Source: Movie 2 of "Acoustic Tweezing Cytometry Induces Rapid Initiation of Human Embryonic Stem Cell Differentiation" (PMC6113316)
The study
The authors attach lipid-shelled, RGD-coated microbubbles to integrins on cultured human embryonic stem cells (lines H9 and H1), apply ultrasound pulses that exert force on the bubbles, and test how single cells and colonies respond.

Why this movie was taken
It is part of the basic description of the method. It is a single-panel, transmitted-light, high-speed recording of adherent cells with microbubbles (mean radius about 2.1 µm); there is no fluorescent marker. The paper does not say which line is shown, nor how this movie differs from Movie 1. The ultrasound comes from a 1 MHz transducer held at 45° above the dish, pulsed once per second. The camera ran at 2000 frames/s; the printed clock runs from -1 s to +7 s, and the file holds 401 frames, so about 20 ms per frame if evenly sampled. Time zero is probably the start of ultrasound, but this is not stated. No scale bar.

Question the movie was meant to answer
What, if anything, do the microbubbles on the cells do before and during repeated ultrasound pulses, and where are they after each pulse?

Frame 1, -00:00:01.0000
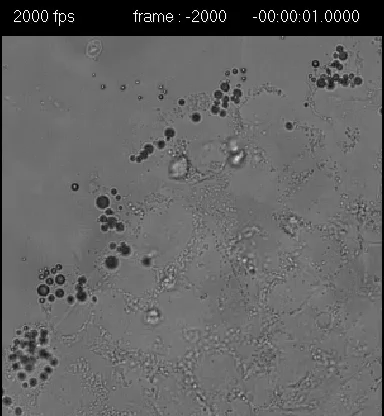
The human embryonic stem cells form a thin, cohesive sheet whose free margin runs diagonally across the field, with granular cytoplasm surrounding smooth ovals that are probably nuclei. Their integrins normally bind extracellular matrix outside the cell and, through adaptors such as talin, couple to actin inside, so force can pass both ways. Here RGD on the microbubble shells stands in for matrix, making each bound bubble a handle on an integrin-cytoskeleton linkage. The gas core, which makes the bubbles look dark, is highly compressible, so ultrasound can make them pulsate, push them along the beam and draw neighbours together. The experiment asks whether the bubbles are displaced by each pulse and whether their tethers pull them back.

The system is now at its baseline, probably one second before the first pulse. Bubbles of varied size sit singly, in short chains and in loose clusters, mostly along the colony margin; few lie over interior cells. Edge cells may expose more integrin on their upper surface, while interior cells may keep it basal, but uneven bubble delivery or washing could give the same pattern. A few small bubbles lie beyond the visible margin, on thin protrusions or the dish. One still frame cannot show which bubbles are firmly attached.

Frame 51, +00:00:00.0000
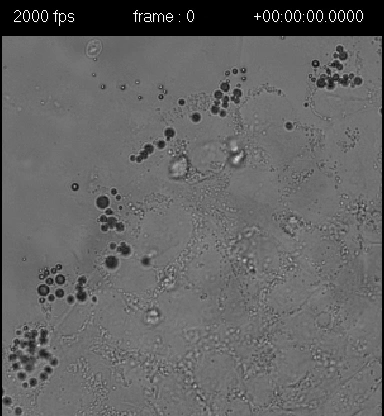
The bubbles stay put through this second of rest, as do the colony margin and granular cytoplasm, so nothing in the system visibly moves up to the clock's zero. That stillness is informative. With the transducer above the dish, the cells probably lie on its floor, where buoyancy pulls each bubble upward; by estimate, a free bubble of 2 µm radius would rise about 10 µm in a second and blur out of focus. Most therefore seem to be held, probably by RGD-integrin bonds, although nonspecific sticking could do the same. Bubbles beyond the visible margin also stay, so holding alone does not prove a link to a cell's cytoskeleton.

Actomyosin usually remodels and drags bound beads over many seconds to minutes, so a quiet second does not mean the cells are inactive. It does mean that an abrupt bubble shift after zero would point to ultrasound rather than drift or cell crawling.

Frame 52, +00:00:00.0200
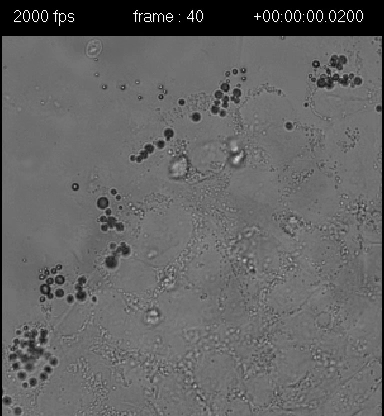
Ultrasound has probably now reached the cells: within 20 ms, after a motionless second, several bubbles shift abruptly, too fast for actomyosin to be dragging them. The moves differ in direction and tend toward neighbours. In the cluster at the colony's far upper edge, the loose upper group drops toward the row below it, its topmost bubble by about its own diameter. A bubble at the field's far edge swings into view toward that cluster, and in the dense cluster at the lower margin one bubble moves inward. Pulsating bubbles attract one another through secondary radiation force, which fits this better than a uniform push along the beam; the same force is invoked for differing bubble directions on other stem-cell colonies (PMC10590420).

The most striking mover is the lone bubble over a cell just inside the margin. It leaves its place, and a new bubble bridges the large bubble and its small neighbours at the margin, so it has most likely crossed three to four of its own diameters to join them. It can have been only weakly anchored. A pale oval beside its old place was already partly visible, so it need not be a response of the cell.

Most other bubbles barely move, held by tethers or crowding. The colony interior stays still; beside the margin a few cell structures shift by far less than a granule's width, so any strain is local.

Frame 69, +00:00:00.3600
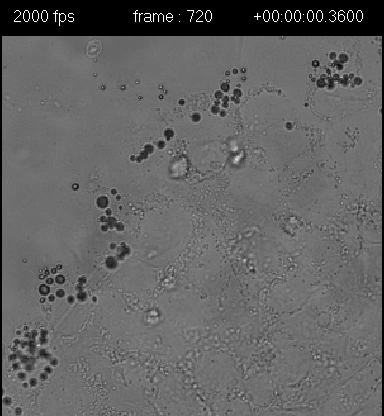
The anchored bubbles now spring back, probably because the pulse has ended and their stretched attachments are releasing stored elastic strain. Displacement still holds at 0.04 s and reverses by 0.06 s, so the force acts for only about 20-60 ms. At the lower margin, the large ring-like bubble parts from the small one it was touching, the bubble drawn into the dense cluster shifts outward again, and the bubble at the field's far edge withdraws.

Recovery is not complete. In the cluster at the colony's far upper edge, the group that had packed down lifts only about halfway, and its topmost bubble stays roughly a diameter lower than it began. The bubble that most likely jumped into the marginal group does not go back; it only shifts over toward its upper neighbours. So some attachments returned their strain, while others slipped or broke and re-formed.

Most recoil is over by about 0.1 s. That speed suggests passive elasticity, probably of the integrin-anchored cortex and membrane, damped by cytoplasm and medium; myosin contraction would be far slower. Loss of bubble attraction alone would leave free bubbles where they were, so the recoiling ones must be tethered, although elastic nonspecific links could also recoil. The far-edge bubble takes longer, still sliding back after 0.1 s, which points to a viscous component. The colony interior does not visibly move.

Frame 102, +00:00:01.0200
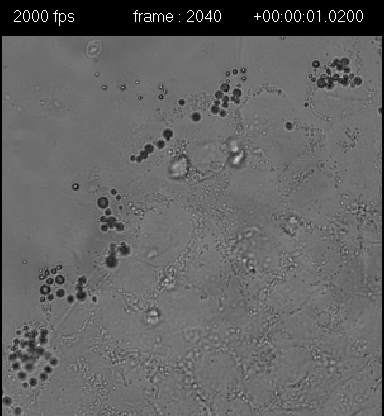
The second ultrasound pulse has probably just arrived: within the last 20 ms the bound bubbles jump again, one second after the first jump, which matches the once-per-second pulsing and supports time zero as ultrasound onset. In the cluster at the far upper edge, the upper group again drops toward the row below, starting from the lower position it kept after the first pulse. In the dense cluster, a bubble moves back into its gap. The bubble that joined the marginal group swings away from its upper neighbours and bridges toward the large bubble.

Until then the main clusters held their recoiled positions for over half a second with little visible creep, so most of their recovery was fast. The bubble at the field's far edge was slower and went on withdrawing from view until just before this pulse, as expected if its anchor has a viscous part. Many of the same bubbles move the same way again, so their attachments survived the first pulse and neighbour arrangement probably sets the direction of pull.

Some small bubbles beyond the margin also shift slightly, so movement alone does not show coupling to a cell. The colony interior still shows no deformation.

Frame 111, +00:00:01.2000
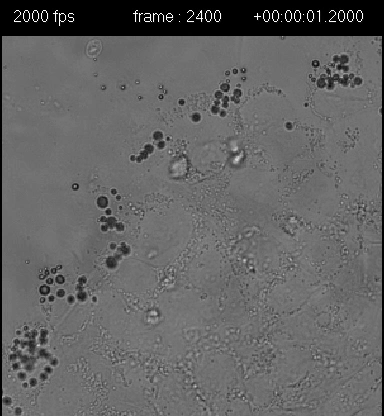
The bound bubbles respond in two steps: some keep moving while the second pulse lasts, then they recoil as it probably ends and loaded tethers release elastic strain. By 1.04 s, with the other bubbles still displaced, the mid-margin chain's large end bubble lets go of the tiny bubble it had been touching and slides by about its own diameter toward the chain. Once recoil starts by 1.06 s it shifts back only partway, coming to rest above the next bubble. Its first anchorage has therefore slipped or broken rather than stretched and returned.

Other bubbles behave more elastically. In the far upper cluster, the upper group lifts partway off the row below, and bubbles in the dense lower cluster move apart. Farther down the margin, the newly joined bubble swings toward its upper neighbours while still touching the large one. Most motion is over by about 1.08 s.

Elastic recoil and lasting slip thus occur together, one second after the first pulse. One tiny bubble well beyond the margin also shifts over roughly 60 ms before settling. It may sit on a thin protrusion or an elastic nonspecific link, so recoil alone does not prove coupling to actin. The colony interior shows no visible deformation.

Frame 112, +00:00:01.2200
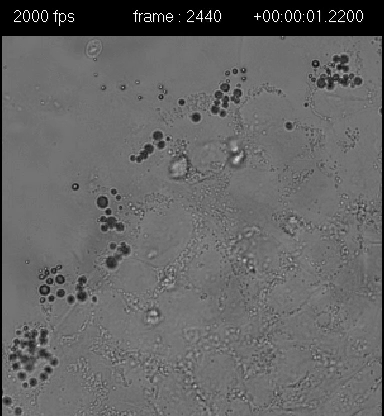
The bubbles and cells are at rest between pulses, and nothing visibly moves over these 20 ms. The mid-margin chain keeps its recoiled arrangement, the clusters at both ends of the margin keep their spacing, and the small bubbles beyond the margin stay where they settled.

The first jump took no longer than this interval, so the stillness suggests that no comparable force is acting now and that the tethers have released most of the strain they can release quickly. Slower viscoelastic creep or actomyosin remodelling could continue below what the image resolves, so this does not show that the cytoskeleton is fully relaxed. The cell margin and granules are also unchanged. If the once-per-second rhythm holds, the next displacement should come near 2 s.

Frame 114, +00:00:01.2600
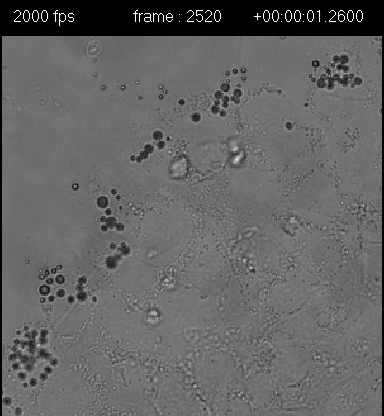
The bubbles and cells remain at rest between pulses, with no visible movement over these 40 ms. The mid-margin chain, the clusters along the colony edge and the small bubbles beyond it all hold their positions, and the cell margin and granules are unchanged.

This extends the quiet period after the second recoil to nearly 0.2 s, so the fast elastic return seems complete at this resolution and any remaining viscoelastic creep must be small or slow. Several bubbles in the chain still touch although no ultrasound attraction is evident, so contact is probably their resting arrangement, set by where their tethers hold them or by shells sticking together. The interval is too short to test attachment by itself: by estimate, even a free bubble would rise only about 0.4 µm. The stronger evidence for tethering remains the repeated recoil.

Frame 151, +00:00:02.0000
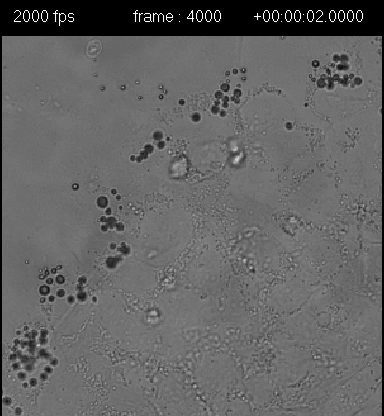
Most bound bubbles stay held between pulses for another 0.74 s, with no jump anywhere along the margin. The mid-margin chain keeps its recoiled, touching arrangement, and the dense lower cluster keeps its gap. In the far upper cluster, the topmost bubbles sit a little farther from the row below, near the limit of what can be resolved.

Slow movement does continue in places. In the marginal group, the bubble that jumped in at the first pulse slides over several tenths of a second from between its neighbours to the side of the large bubble, and the bubble at the field's far edge withdraws further from view. No ultrasound is probably acting, so these look like slow relaxation of viscoelastic attachments, although a loosely held bubble could also be rolling against its neighbour.

This longer wait tests attachment better than the last intervals: by estimate, a free bubble of 2 µm radius would rise about 7 µm and change focus, yet the bubbles look similarly sharp. Two pulses have therefore left most attachments intact, whether through integrins or nonspecific sticking. The cell margin and granules also hold still, so no delayed contraction or retraction is visible. The third pulse's effect has not appeared by 2.00 s, just as the bubbles were still at rest at zero.

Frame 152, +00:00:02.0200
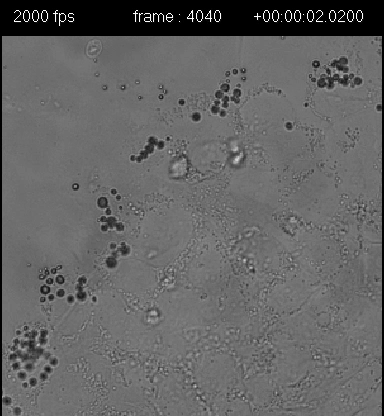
The third ultrasound pulse has probably arrived, and the bound bubbles jump within 20 ms, again about one second after the previous jump. The mid-margin chain's large end bubble slides by most of its own diameter, past the bubble it had rested above and on toward the next ones. This continues its earlier slide rather than repeating a path, so it is being passed along the chain from one neighbour to the next. The far upper cluster's upper group packs toward the row below, a bubble in the dense lower cluster moves inward, and farther along the margin a small bubble swings around its large neighbour. In these clusters the repeated inward moves suggest that attachments still hold and that bubble arrangement guides the pull.

A lone bubble over a cell farther inside the colony, not the one that jumped at the first pulse, and one beyond the margin barely move, as expected if attraction between bubbles dominates. However, several tiny, well-separated bubbles beyond the margin shift slightly colonyward, so a beam push or fluid streaming probably adds a weaker common force on loosely held bubbles. The colony interior remains still, so any cytoskeletal strain stays local or below resolution.

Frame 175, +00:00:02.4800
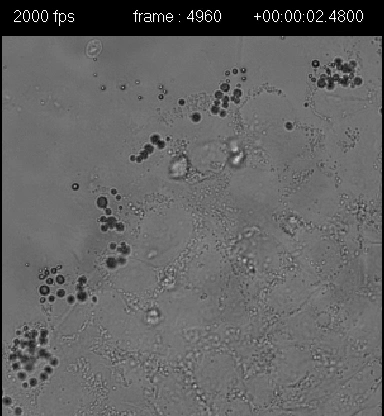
The bound bubbles recoil for a third time, probably because the pulse has ended and their loaded tethers are releasing elastic strain, but recovery is again partial. By 2.10 s, the far upper cluster's packed group has spread sideways and up, yet it rests closer to the row below than it did after the second pulse. The mid-margin chain's end bubble moves back only part of the way, so it stays farther along the chain. The small bubble lower on the margin drops to the side of its large neighbour by about 2.3 s, more slowly than the others, and bubbles in the dense lower cluster move outward. Many attachments still store and return force, while the upper cluster and the chain keep some of each displacement, as slipping bonds or a yielding cortex would allow. In other stem-cell colonies, unrecovered displacement likewise grew with repeated pulses (PMC10590420).

Several tiny bubbles beyond the margin also slip back away from the colony. They are therefore elastically tethered, which refines my earlier description of them as loosely held; streaming alone would not return them. Their anchors could be thin protrusions, matrix or nonspecific links. The lone interior bubble and the cell margin stay put, with no visible contraction in reply.

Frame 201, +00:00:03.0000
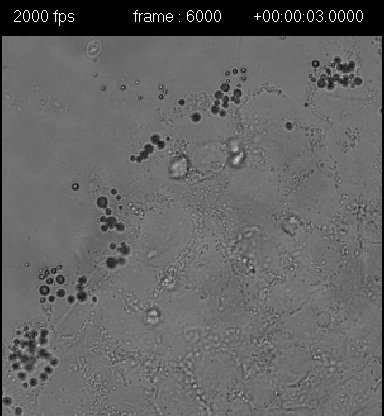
The bound bubbles stay held between pulses for another 0.52 s, and most of them do not visibly move. The mid-margin chain, the dense lower cluster, the tiny bubbles beyond the margin and the lone bubble inside it all keep their positions, so the third pulse left these attachments holding too.

The exception is the far upper cluster, where a few bubbles of the upper group shift by a fraction of their diameter, the topmost one farther from the row below, while that row stays put. A similar hint appeared before the third pulse, so this modestly strengthens the case for slow viscoelastic creep after the fast elastic recoil, probably as the cortex beneath yields and recovers gradually. Bubbles sliding past one another could look the same, and the shift is too small to show its time course.

The colony margin and granules do not visibly change, so there is still no sign of contraction.

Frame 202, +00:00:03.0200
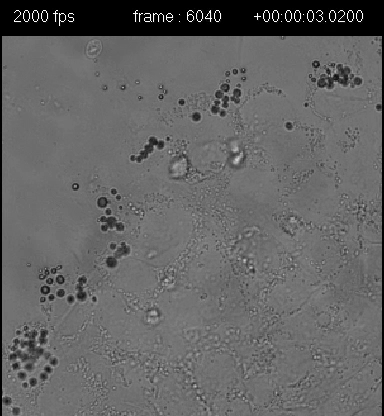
The fourth ultrasound pulse has probably arrived, and the bound bubbles jump again within 20 ms, one second after the third. In the far upper cluster, the upper group drops onto the row below, with its topmost bubble moving nearly its own diameter. The mid-margin chain's end bubble slides back into line, and farther down the margin the small bubble swings around its large neighbour. The slight spreading of the upper cluster before this pulse therefore did not mean that its bubbles were coming loose, and their attachments still carry load.

Direction again favours bubble attraction. At the field's far edge, a bubble over the colony moves into view toward the upper cluster, as it has at each earlier pulse, though unseen neighbours could also act on it, while several tiny bubbles beyond the margin shift the opposite way. A uniform beam push cannot explain both, although weak streaming may add to the tiny bubbles' motion. A bubble at the lower edge of the field, which barely stirred at the first pulse, now moves about twice as far as at the third, so its attachment is probably yielding more with repeated loading. The lone interior bubble and the colony interior do not visibly move, so any strain in the cells remains local or unresolved.

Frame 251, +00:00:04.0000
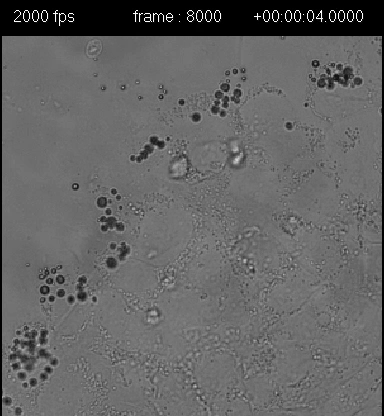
The bound bubbles recoil for a fourth time, probably because the pulse has ended, but this time recovery is uneven. By 3.18 s, the tiny bubbles beyond the margin slip back from the colony, the bubble at the field's far edge withdraws mostly out of view, and bubbles in the dense lower cluster move apart. Lower on the margin, a small bubble re-emerges beside its large neighbour. These tethers still behave mostly elastically.

The far upper cluster is different: its upper group shifts only slightly and stays packed against the row below through 4.00 s, without the spreading seen after earlier pulses. Its shells may have stuck together, or the pulse may have broken integrin bonds, which then re-formed elsewhere; irreversible yielding of the cortex could look similar. My earlier suggestion of slow creep apart in this cluster gains no support here.

The colony margin and granules do not visibly change, so no contraction is evident.

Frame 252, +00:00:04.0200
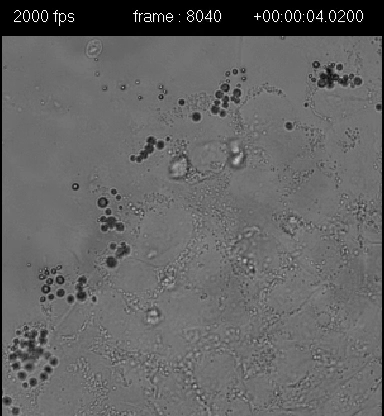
The fifth ultrasound pulse has probably arrived, and the bound bubbles jump again within 20 ms, on the same one-second rhythm. The far upper cluster responds most: bubbles from its colony-interior side gather sideways into a compact core, and a large one leaves its place, probably travelling more than its own diameter, so the end of the row beneath it is exposed. Some bubbles there still slide freely, which weakens my suggestion that stuck shells kept the whole group packed. Bonds broken and re-formed elsewhere, or a yielded cortex, remain possible, since this path differs from the earlier ones.

Other tethers repeat their response. The mid-margin chain's end bubble moves back into line, a bubble in the dense lower cluster moves inward, and the bubble at the field's far edge comes back into view. Tiny bubbles beyond the margin again shift slightly colonyward, while the lone interior bubble, margin and granules stay put, so no wider cell deformation is visible.

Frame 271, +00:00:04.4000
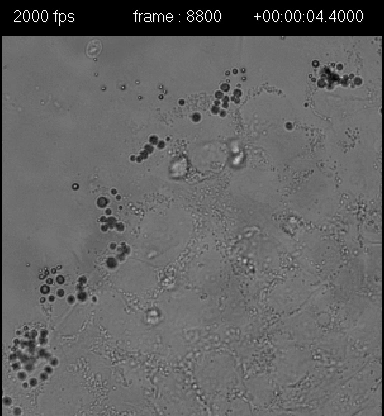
The bound bubbles recoil for a fifth time, probably because the pulse has ended and their stretched tethers are releasing elastic strain. By 4.08 s, the bubble at the field's far edge has withdrawn partway, and it slips mostly out of view by about 4.14 s. This fast return followed by a short tail fits a viscoelastic anchor, probably integrin-linked cortex and membrane. The mid-margin chain's end bubble shifts partly back, the dense lower cluster's centre opens up, and tiny bubbles beyond the margin slip away from the colony.

The far upper cluster only partly relaxes: its core rearranges slightly but stays compact through 4.40 s, with overlapping bubbles that may be stacked. This second incomplete return strengthens the case for lasting rearrangement there, whether from bonds broken and re-formed, a yielded cortex or bubbles adhering to one another. The lone interior bubble, colony margin and granules do not visibly move, so no contraction is evident.

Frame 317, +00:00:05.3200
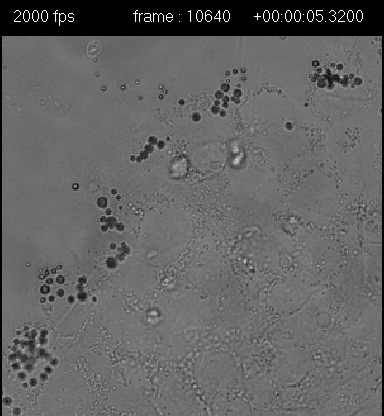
The bound bubbles complete a sixth cycle of probable ultrasound loading and elastic recoil, but the far upper cluster settles into another new arrangement. After resting through at least 4.86 s, they have jumped by 5.02 s, on the one-second rhythm: the bubble at the field's far edge comes into view, the mid-margin chain's end bubble moves into line, and the upper cluster's core regroups. By 5.16 s the edge bubble has mostly withdrawn and the chain's end bubble has shifted back, perhaps slightly short of its previous place, so these tethers still store and return force.

In the upper cluster, the overlapping core has changed from a slanted to a more upright stack, still held at 5.32 s. Successive changes of resting position suggest progressive rearrangement, probably through bonds slipping and re-forming or bubbles sticking together; cortical yielding remains possible. The lone interior bubble, colony margin and granules do not visibly move, so the cells show neither contraction nor wider deformation.

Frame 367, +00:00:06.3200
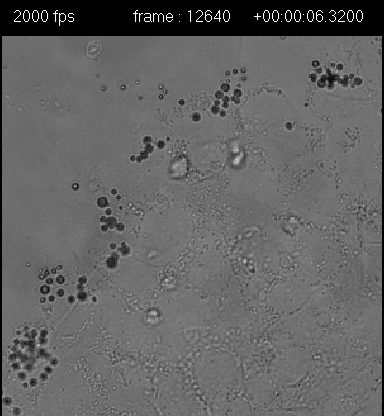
The bound bubbles go through a seventh probable ultrasound pulse, and several come to rest in new places. They hold still through 6.00 s, jump by 6.02 s and begin to recoil by 6.06 s, the same timing as in every earlier cycle. The mid-margin chain's large end bubble moves farther along the chain and now sits beside the third bubble, beyond the one it rested above after the second pulse. Its successive resting places have all lain farther along, so its shorter returns were real net displacement, probably by bonds slipping and re-forming as each neighbour pulls it on.

Lower on the margin, a small bubble now rests against its large neighbour, and the far upper cluster rearranges again around its persistent overlapping core. The bubble at the lower edge of the field shows the elastic extreme: it swings by nearly half its diameter, its largest move so far, and is still creeping back at 6.32 s. Larger swings with slower return suggest that its anchor has softened without breaking. One tiny bubble far beyond the margin has become fainter but remains near its place.

The dense lower cluster regains its spacing, and the lone interior bubble and colony interior are unchanged, with no contraction or wider deformation visible.

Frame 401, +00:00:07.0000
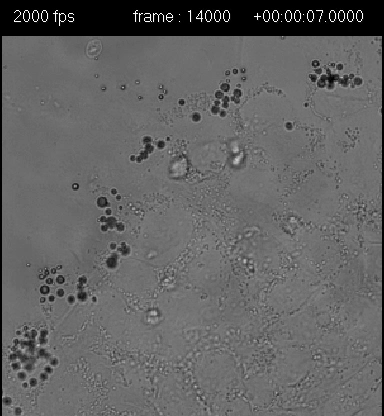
The bound bubbles are at rest again, and most stay held for another 0.68 s after the seventh probable pulse. The mid-margin chain's end bubble keeps its new place farther along the chain, and the far upper cluster keeps its overlapping core. The positions left by that pulse are therefore stable on this timescale, set by tethers and contacts between bubbles, with no visible slow return to the original layout. No eighth jump has appeared by 7.00 s, as expected if displacement follows just after each whole second.

The bubble at the lower edge of the field is the exception. It creeps the rest of the way back and by 7.00 s sits close to where it began, so even its largest displacement was recoverable; the slow tail fits a viscoelastic anchor. Well beyond the margin, the tiny bubble that had faded looks sharper again and shifts slightly back, probably as it moves through focus on its tether.

Across the recording, many tethers recoil, quickly or with a slow tail, while crowded clusters rearrange. The colony shows no contraction, though slower actomyosin responses would outlast this movie.

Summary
RGD-coated microbubbles act as handles on the stem cells, probably through integrins coupled to actin. Ultrasound pulls on the bubbles, and their attachments resist, store strain and partly return it. From -1 to 0 s, bubbles and colony were still. By 0.02 s many bubbles jumped, mostly toward neighbours, as expected if pulsating bubbles attract one another. Recoil began between 0.04 and 0.06 s and was mostly over by about 0.1 s. The same cycle followed each whole second, seven in all, the last at 6.02 s.

Recovery varied. The bubble at the field's far edge returned close to its starting place, with a slow tail after the fast recoil. The far upper cluster recovered only partly from the first pulse on, sank closer to the row below with each of the first four, and then stayed packed. The mid-margin chain's large end bubble slipped at 1.04 s and rested successively farther along the chain at 1.20, 2.48 and 7.00 s. The lone bubble that left its place at 0.02 s most likely joined a marginal group and then shifted among those neighbours. The cells showed no contraction or visible margin movement in eight seconds.

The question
The movie answers this largely. Before ultrasound the bubbles stay still (-1 to 0 s). At each pulse many jump within about 20 ms, chiefly toward neighbours, while most isolated ones barely move. Afterward many return fully or partly, but not all: at 7.00 s the far upper cluster is more compact, the chain's end bubble has migrated and the lone bubble has not gone back. Between pulses most bubbles hold still, though a few creep for tenths of a second. The force lasts roughly 20-60 ms per pulse, judging from when recoil starts. The movie does not show single acoustic oscillations, measure force, or prove that tethers are integrin-actin linkages.

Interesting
1. Some bubbles recoil while others ratchet. The chain's end bubble and one tiny bubble beyond the margin end displaced. A bubble at the lower edge of the field instead swings farther over the seven pulses, from almost nothing to nearly half its diameter, returns more slowly, yet ends where it began. Softening of its anchor could do this; so could changing pull from neighbours. In another study of stem cells under the same method, peak and unrecovered displacements both grew with repeated pulses (PMC10590420). The motions are fairly certain, the cause is not. Track bubbles with and without RGD, blocking antibody or actin inhibitors.

2. Force may reach the cells locally. With each pulse a refractile body about three bubble diameters from the nearest upper cluster, and granules beside a mid-margin bubble group, shift by a small fraction of a bubble's width and relax, while interior cytoplasm does not move. The shifts recur at every pulse, but a bubble's halo may contribute beside the group, and the refractile body may be debris on the cells. Test at higher magnification with labelled actin or mitochondria.

3. Bubbles sit mainly along the colony margin. Edge cells may expose more apical integrin, making mechanical stimulation uneven; washing could also explain it. The pattern is clear in this one field, the cause uncertain. Map active integrin against bubble density across colonies, with non-RGD controls.

